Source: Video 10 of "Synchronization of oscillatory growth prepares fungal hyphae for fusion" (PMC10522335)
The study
The authors film hyphae of the nematode-trapping fungus Arthrobotrys flagrans, growing alone or near another hypha, with fluorescently tagged signalling and growth proteins. They combine this with a mathematical model and test the role of calcium.

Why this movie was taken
Calcium was suspected to take part in communication between hyphae, so intracellular calcium was followed during what the on-screen text calls a hyphal fusion event. The hyphae express R-GECO, a genetically encoded reporter that fluoresces more when calcium rises, under the h2b promoter, with no treatment mentioned. In the matching figure, intensity is coloured with the Fire scale: blue and magenta are low, yellow and white high; the movie appears to use the same colours. Hyphae grew on thin low-nutrient agar, normally with 1 µM CaCl2, and were imaged by confocal microscopy (63x oil objective). There is one image panel, with a text card beside it at the start. The printed clock, apparently min:s, runs from 00:00 to 31:29. Frame interval and scale are not given.

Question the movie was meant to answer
Does calcium inside the two hyphae change over time, where, and is there any relation between the two hyphae?

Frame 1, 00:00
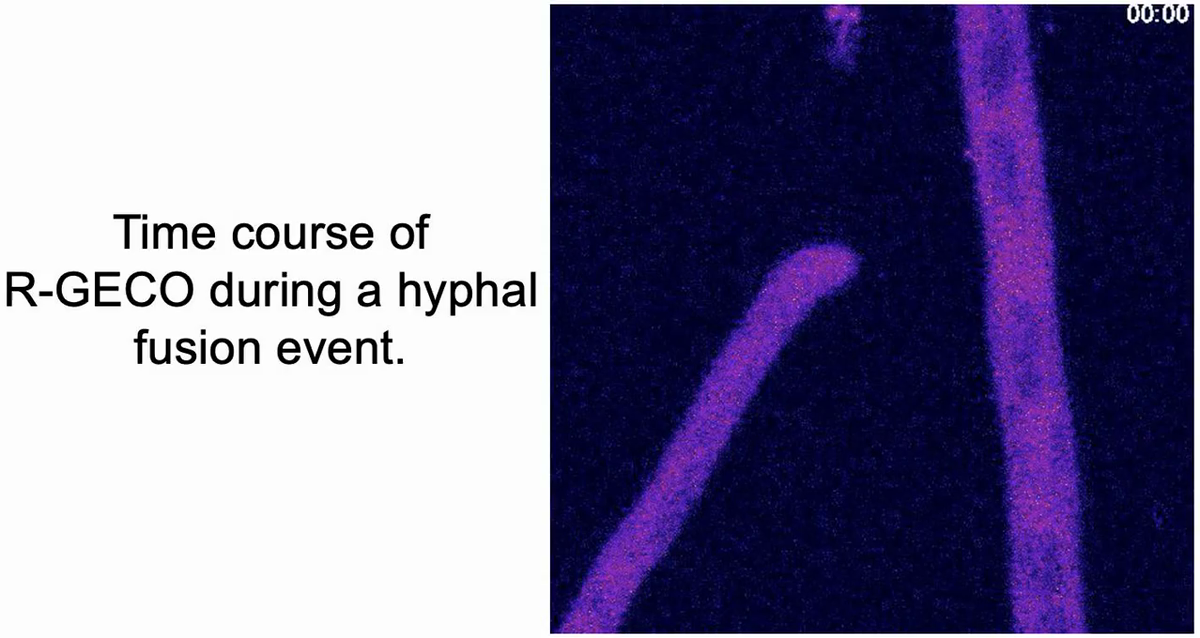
Two hyphae of *A. flagrans* are close enough to signal to each other. One ends in a growing tip; the other is a wider, older-looking hypha that crosses the field and offers its flank. A hypha extends by delivering secretory vesicles to its apex, and in other filamentous fungi pulses of calcium entering at the tip help time actin assembly and exocytosis. In fungi such as *Neurospora*, fusing cells find each other by taking turns to send and receive a signal, then dissolve the walls between them to join their cytoplasm into one network. R-GECO asks whether cytosolic calcium rises in these hyphae, where, and whether one hypha's changes relate to the other's.

The tip has already bent sharply from its earlier course and points at its neighbour's flank, so it has probably begun to steer toward it, though one frame cannot exclude a chance bend. A clear gap remains, so they have not touched here. R-GECO sits low on the colour scale in both, but not evenly: it is somewhat higher in the flank opposite the tip than elsewhere in the wide hypha, and slightly higher toward the growing apex than in its shaft. Darker patches inside the wide hypha are probably vacuoles that exclude the reporter. Brightness also depends on reporter amount, so only changes over time will be informative.

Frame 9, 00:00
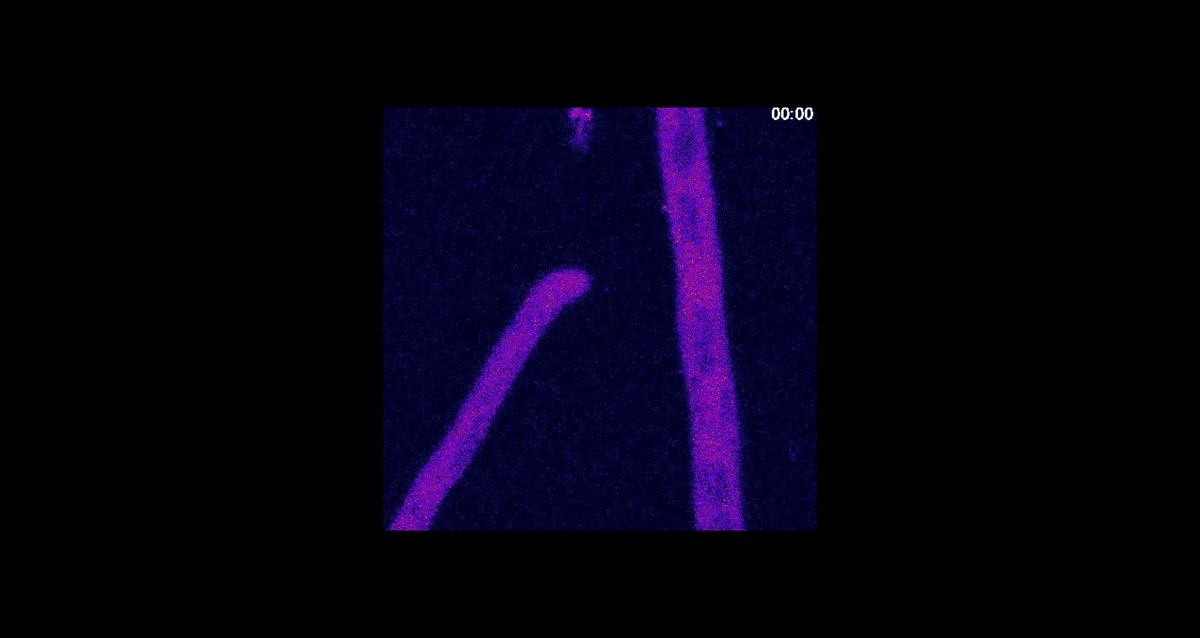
The two hyphae have not changed, because the clock still reads 00:00 and this is the same moment redrawn at a smaller size. The gap to the neighbour's flank and the bend of the tip are the same in proportion to hyphal width, so the tip has neither grown nor retracted. R-GECO shows no calcium rise in either hypha, and the slightly deeper tone comes with the change of layout.

This view is therefore the starting point for what follows: two separate cytoplasms, with the flank opposite the tip already somewhat brighter than the rest of its hypha. That patch may be lasting, or a calcium pulse caught part-way, so this single moment should not be taken as a resting level. While the gap remains, calcium cannot pass from one cytoplasm to the other, so any linked change before contact would have to depend on a signal crossing the medium or on a stimulus both hyphae share.

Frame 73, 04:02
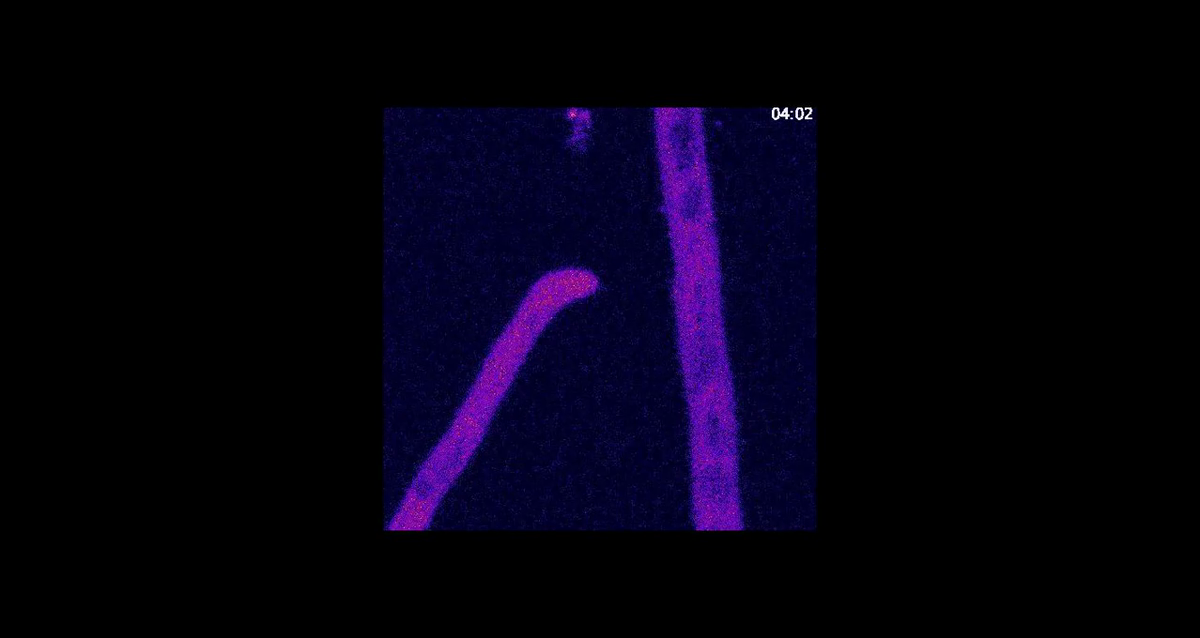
The two hyphae raise calcium in turn, each answering the other about a minute later. R-GECO peaks in the tip hypha near 00:30 and 02:24 and is high there again at 04:02; in the flank it peaks at 01:31, the strongest rise at roughly 60% above its trough, and near 03:20. Each hypha is dim when the other is bright, so a change in illumination or focus of the whole field cannot explain the pattern. In both, the rise is strongest close to the facing surfaces, near the apex and in the flank opposite it, and weakens along the hypha. Two or three turns each already suggest a cycle a little under two minutes long, perhaps tied to taking turns at signalling.

The tip keeps growing toward its neighbour, but slowly: in four minutes it extends by roughly a quarter of its own width and narrows at the apex. Its continued course strengthens the case for steering over a chance bend. From about 03:20 the flank opposite the tip starts to bow outward, so slightly that it is barely above the straight wall by 04:02. The calcium pulses there therefore precede any visible outgrowth, and the gap remains.

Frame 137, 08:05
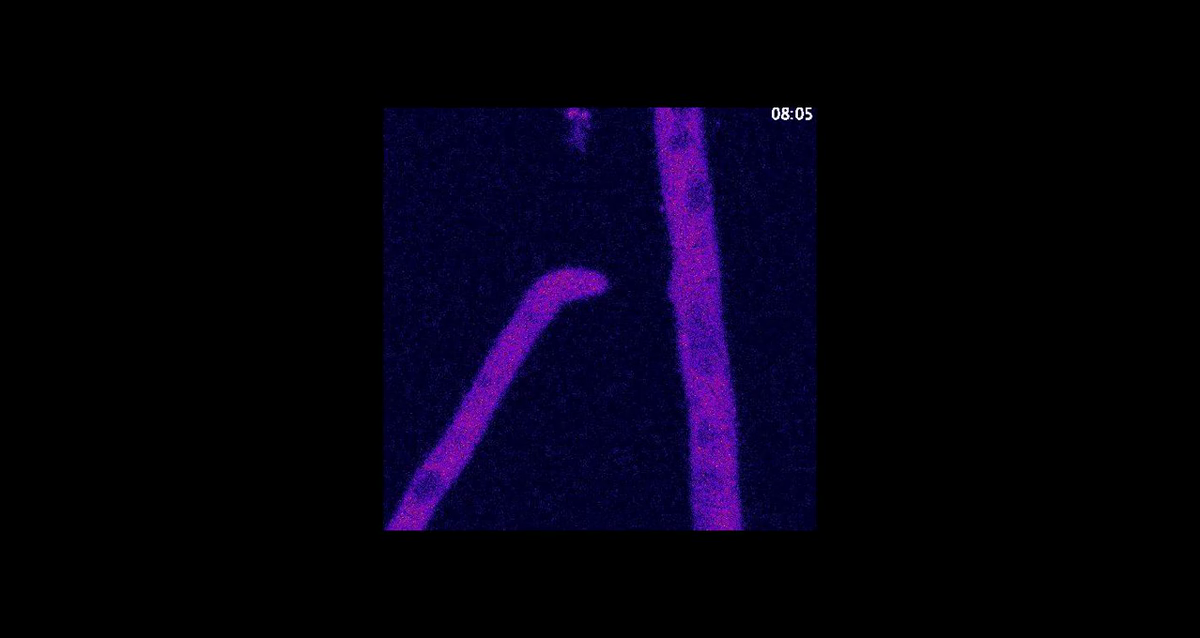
The wide hypha is answering the tip: its wall now swells directly opposite the approaching apex. The bowing that was barely detectable at 04:02 grows steadily, is easy to see by about 06:00 and persists through 08:05, so it is not flicker. A mature wall must be locally loosened and supplied with new material to bulge, so the hypha has probably set up a new growth site there, likely in response to a signal from the tip. The tip meanwhile advances by a little more than a quarter of its width, still aimed at this spot and without contact.

Calcium keeps changing places in strict turn. R-GECO is high in the tip hypha at 04:10, 06:04 and 07:43, and in the flank at 05:11 and 06:57, each rise falling about midway between two rises of the partner. The repeat time stays near 1 min 45 s, so two separate cytoplasms are now holding opposite phases of one rhythm. The flank's rise is centred on the swelling but spreads well beyond it, and whether calcium drives the exchange or follows it is not shown.

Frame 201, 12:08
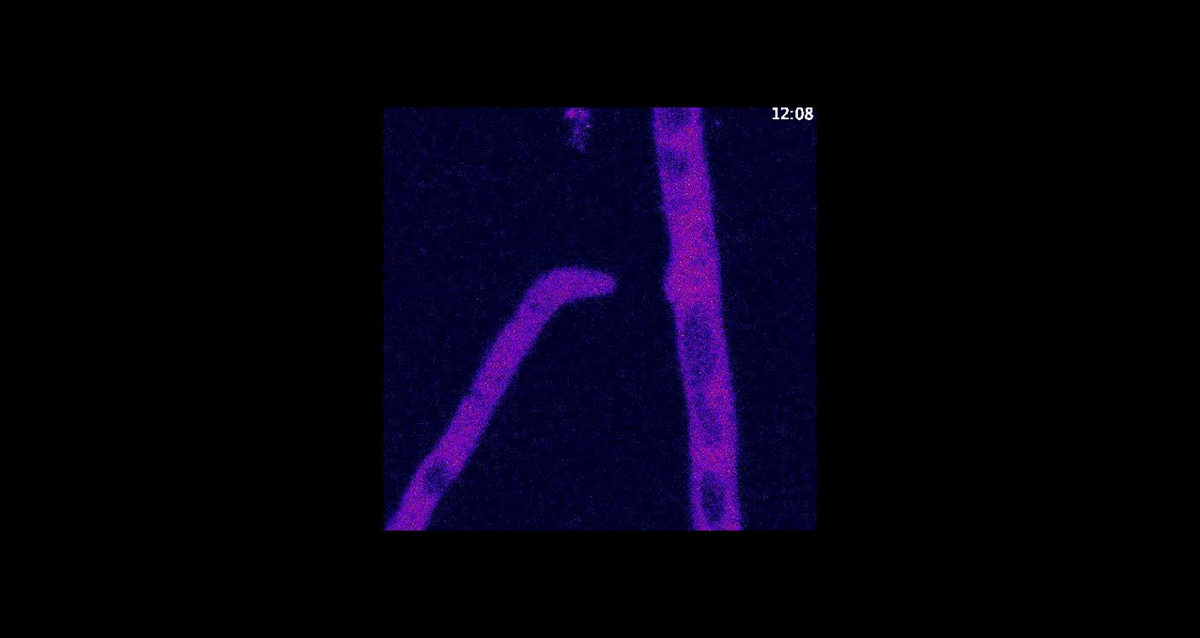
The two hyphae are now growing toward each other. The flank's swelling has become a distinct bud aimed at the tip, while the tip adds about a quarter of its width and tapers further. Together they close about a fifth of the gap. The bud's steady enlargement in one place supports a new growth site, with secretion probably focused there, and the tip's continued aim suggests that signals pass both ways.

The calcium turns continue without a missed beat. R-GECO peaks in the flank and bud at 08:51 and 10:37 and is rising again at 12:08; the tip hypha peaks at 09:44 and about 11:25, and is low at 12:08. Each hypha keeps its interval of a little under two minutes, with the partner's rise near the middle. The flank's rise includes the bud and extends along the hypha. A large vacuole, probably, has settled just beside the bud, leaving it rich in cytoplasm, so some local contrast may reflect reporter amount. That would not explain the tip's opposite changes.

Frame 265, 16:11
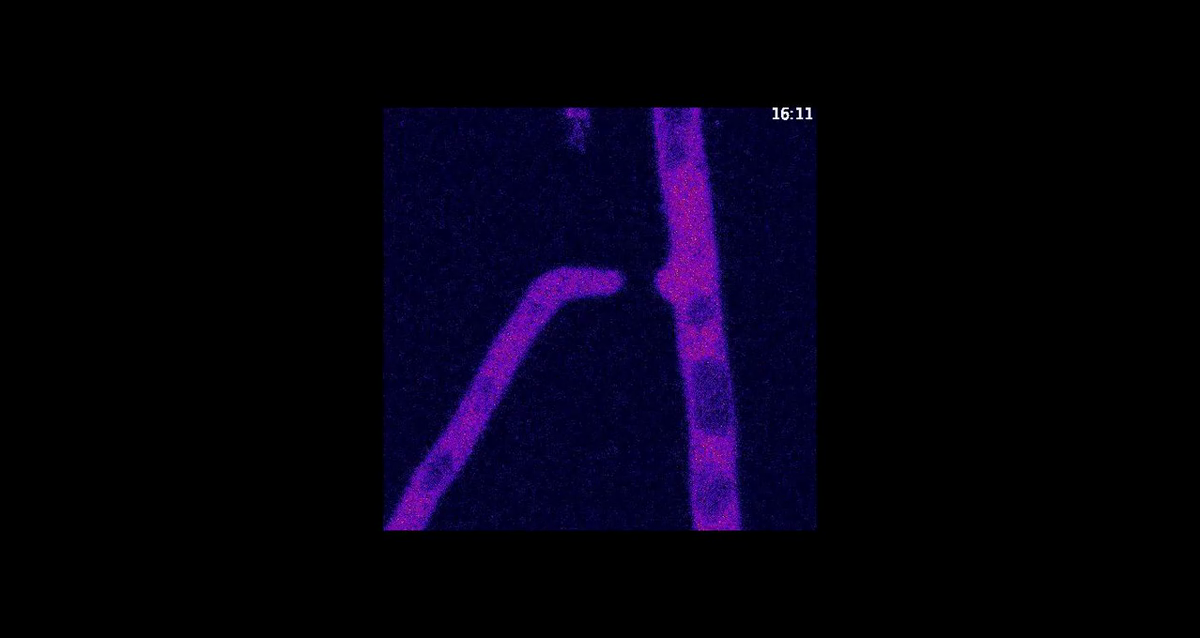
Both growth sites keep advancing toward each other, at nearly equal rates. The tip and the bud each extend by roughly a quarter of the tip hypha's width, closing about a third of the remaining gap. The bud now stands out as a short, rounded branch with a narrowing base, and the tip, tapered at 12:08, has become blunter and straighter. Both have probably kept polarised secretion aimed at the other, but they are still separate.

The calcium exchange also holds: R-GECO peaks in the flank and bud at 12:23, 14:10 and 15:56, and in the tip hypha at 13:24 and 15:03, again about halfway between. The flank's intervals stay close to 1 min 46 s, as regular as before. One brief flash of the tip hypha at 13:54, seen in a single image, falls outside this pattern. Each rise spreads well behind its growth site but is strongest near it. Vacuoles shift below the bud, but the vacuole-poor flank on its other side also brightens and fades, so their movement cannot explain the pulses.

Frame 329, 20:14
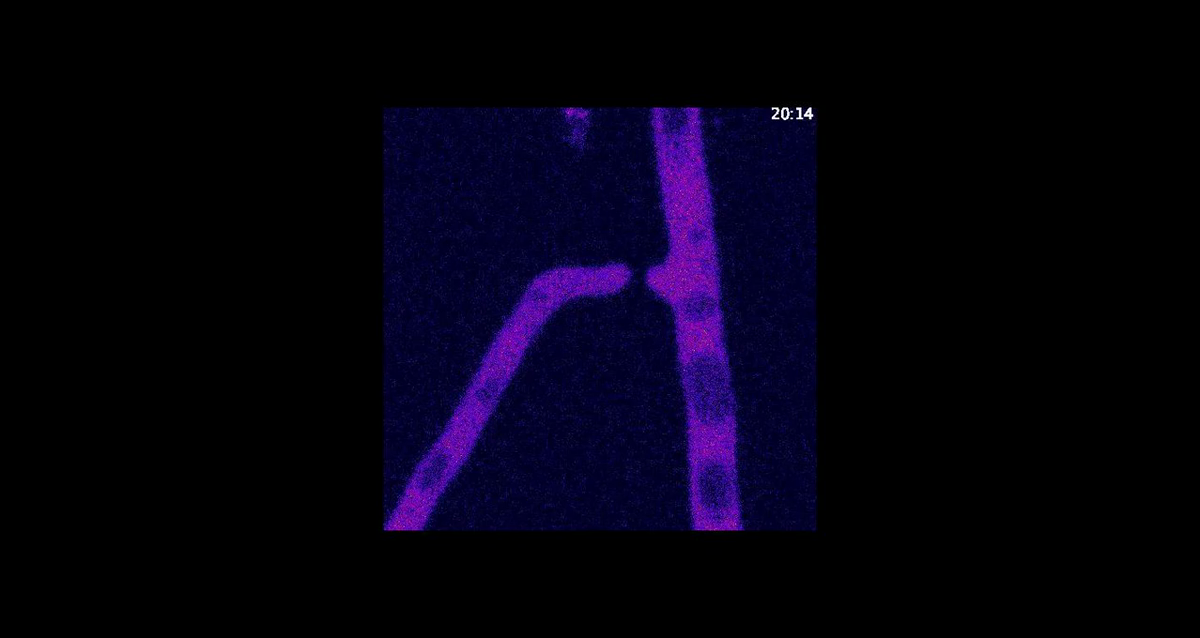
The two growth sites keep homing in on each other, and the bud now extends slightly faster than the tip. The bud adds about a third of the tip hypha's width and the tip about a quarter, halving the gap without contact. The bud has become a tapered branch, while the tip turns slightly, close to the line of the bud's apex. This late correction suggests that the hyphae are still sensing each other, probably by shifting secretion within each apex, rather than growing straight along a course set earlier.

The calcium exchange becomes lopsided while a gap still remains. The flank and bud keep full-sized rises at 17:42 and 19:28, still about 1 min 46 s apart. The tip hypha peaks clearly at 16:57, between two flank rises, but only weakly near 18:28, and its overall R-GECO level starts to sink. A short tip flash at 17:42 even coincides with the flank's rise. The background stays constant and the flank does not dim with it, so the tip's decline is hard to blame on bleaching; lower calcium, less reporter in the arm or spreading vacuoles are all possible. Because the cytoplasms remain separate, calcium cannot be flowing between them; whether its pulses drive the signalling or follow from it remains open.

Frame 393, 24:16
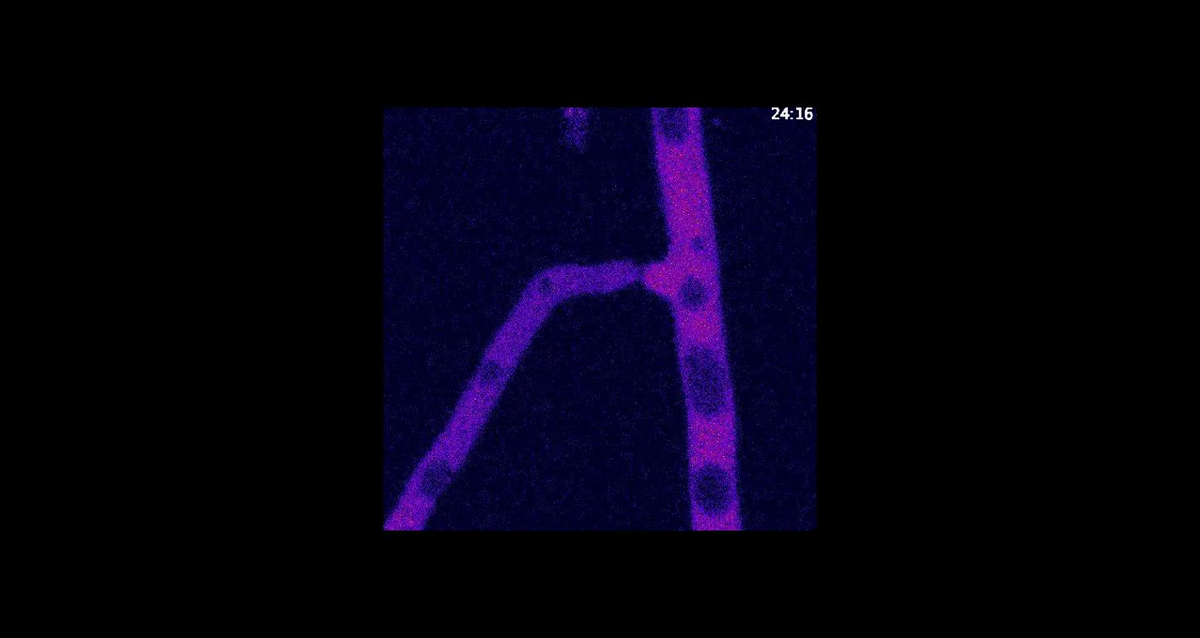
The two growth sites now meet, or come so close that the gap is barely resolved, but their cytoplasms still appear separate. The tip does most of the closing, extending by about a third of its width and narrowing at its apex, while the bud advances only slightly. From about 22:45 to 23:15 the gap shrinks to a thin dark seam, which remains at 24:16. The seam probably marks the two cell walls, which must adhere and be locally dissolved before the membranes can fuse.

Only one side keeps the calcium rhythm up to contact. R-GECO rises strongly in the bud and flank at 21:07 and 22:53, on the same beat as before, and more weakly around 24:00 to 24:30. The tip hypha gives two faint rises, at about 20:21 and 22:00, still between the flank's peaks, and no clear one after that, while its level continues to sink. Sampling every few seconds makes a missed pulse unlikely. The tip's turn in the exchange therefore dies away just before contact rather than because of an open pore: the sharp step in R-GECO at the seam at 24:16 argues against a connection that would let calcium and reporter mix freely.

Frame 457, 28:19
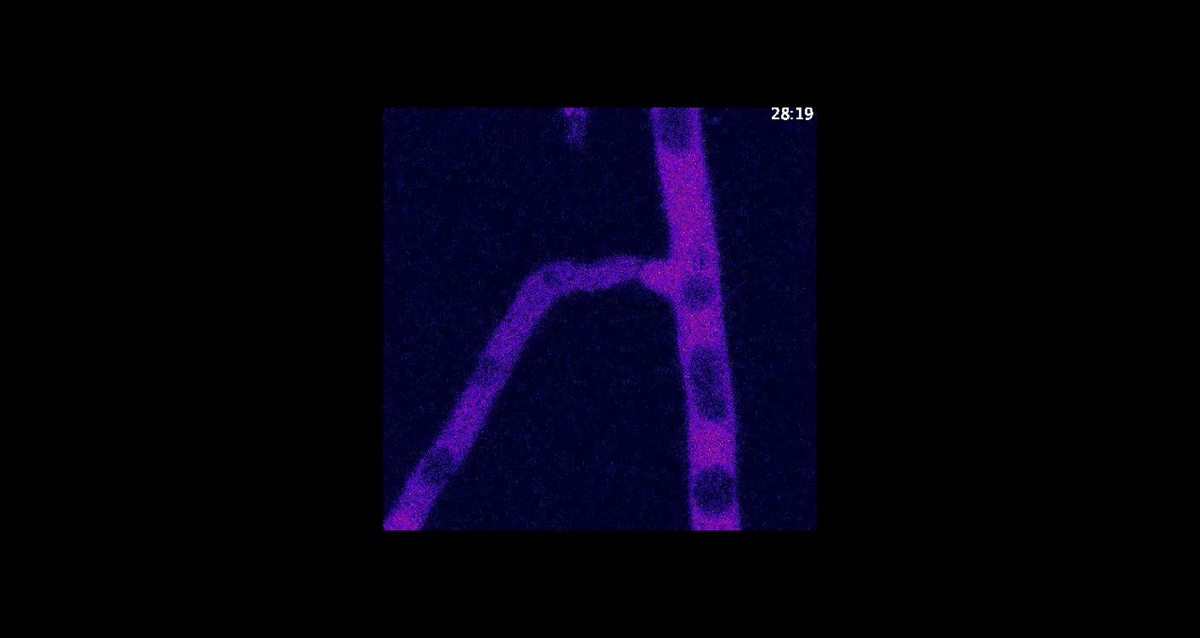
The two hyphae are now firmly in contact, and growth has given way to pressing and broadening at the junction. The tip and bud hardly advance any further. The dark seam is narrow but still visible through about 26:56, and by 28:19 it has almost disappeared as the contact widens. The walls have probably flattened against each other and adhered, perhaps with some local thinning. The tip's arm also becomes more bowed just behind the junction, as expected if it still extends slightly while its apex is held, though a late change of course could look similar.

The cytoplasms do not yet appear to be freely joined. R-GECO still drops from the bright bud to the dimmer tip hypha, whereas an open pore should let calcium and reporter even out. The flank and bud go on pulsing after contact, at about 24:30, 26:10 and 27:49, with the old interval of roughly 1 min 40 s but about half the former size or less. The tip hypha shows no pulses in return and keeps dimming. What has been lost is the partner's turn, perhaps because the tip no longer needs to find its target, while the flank's own rhythm outlasts the exchange.

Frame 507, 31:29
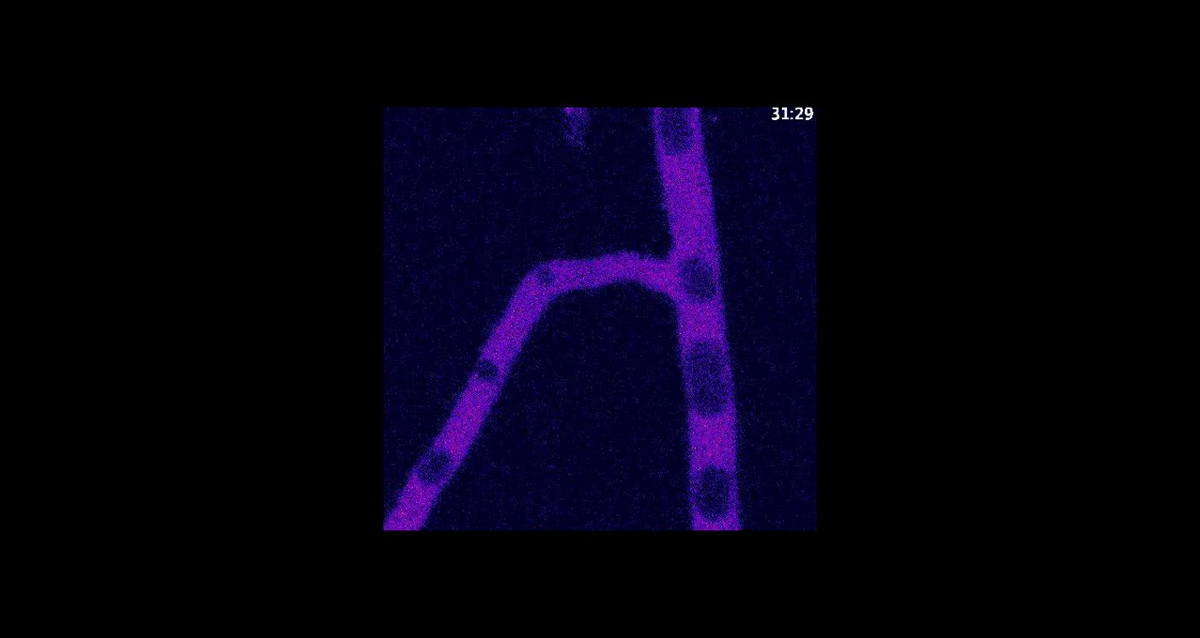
The two hyphae have most likely fused, opening a pore at about 29:20 to 29:35. At 29:20 the step in R-GECO between bright bud and dim tip hypha is still sharp, so the cytoplasms were separate. The bud and flank then reach one more calcium peak at 29:28, and just as it crests the arm of the tip hypha starts to brighten. By 29:50 the sharp step is gone and the arm grades into the bud. The rise spreads through nearly all of the visible tip hypha within about half a minute while the flank dims, and by 31:29 the two are nearly even, with no seam across the bridge.

Such a sudden, lasting match fits dissolved walls and fused membranes, with reporter protein and calcium mixing. The far part of the tip hypha, roughly ten hyphal widths away, brightens only some 15 s after the arm, which is quick for a protein spreading by diffusion alone, so cytoplasmic flow or a real calcium rise in the tip hypha may contribute. A coincidental rise there as the flank fell is less likely because the levels stay matched for over a minute. The flank's next pulse, due around 31:14 on its earlier beat, does not appear, as expected if one shared cytoplasm replaces two signalling partners, though this window is short.

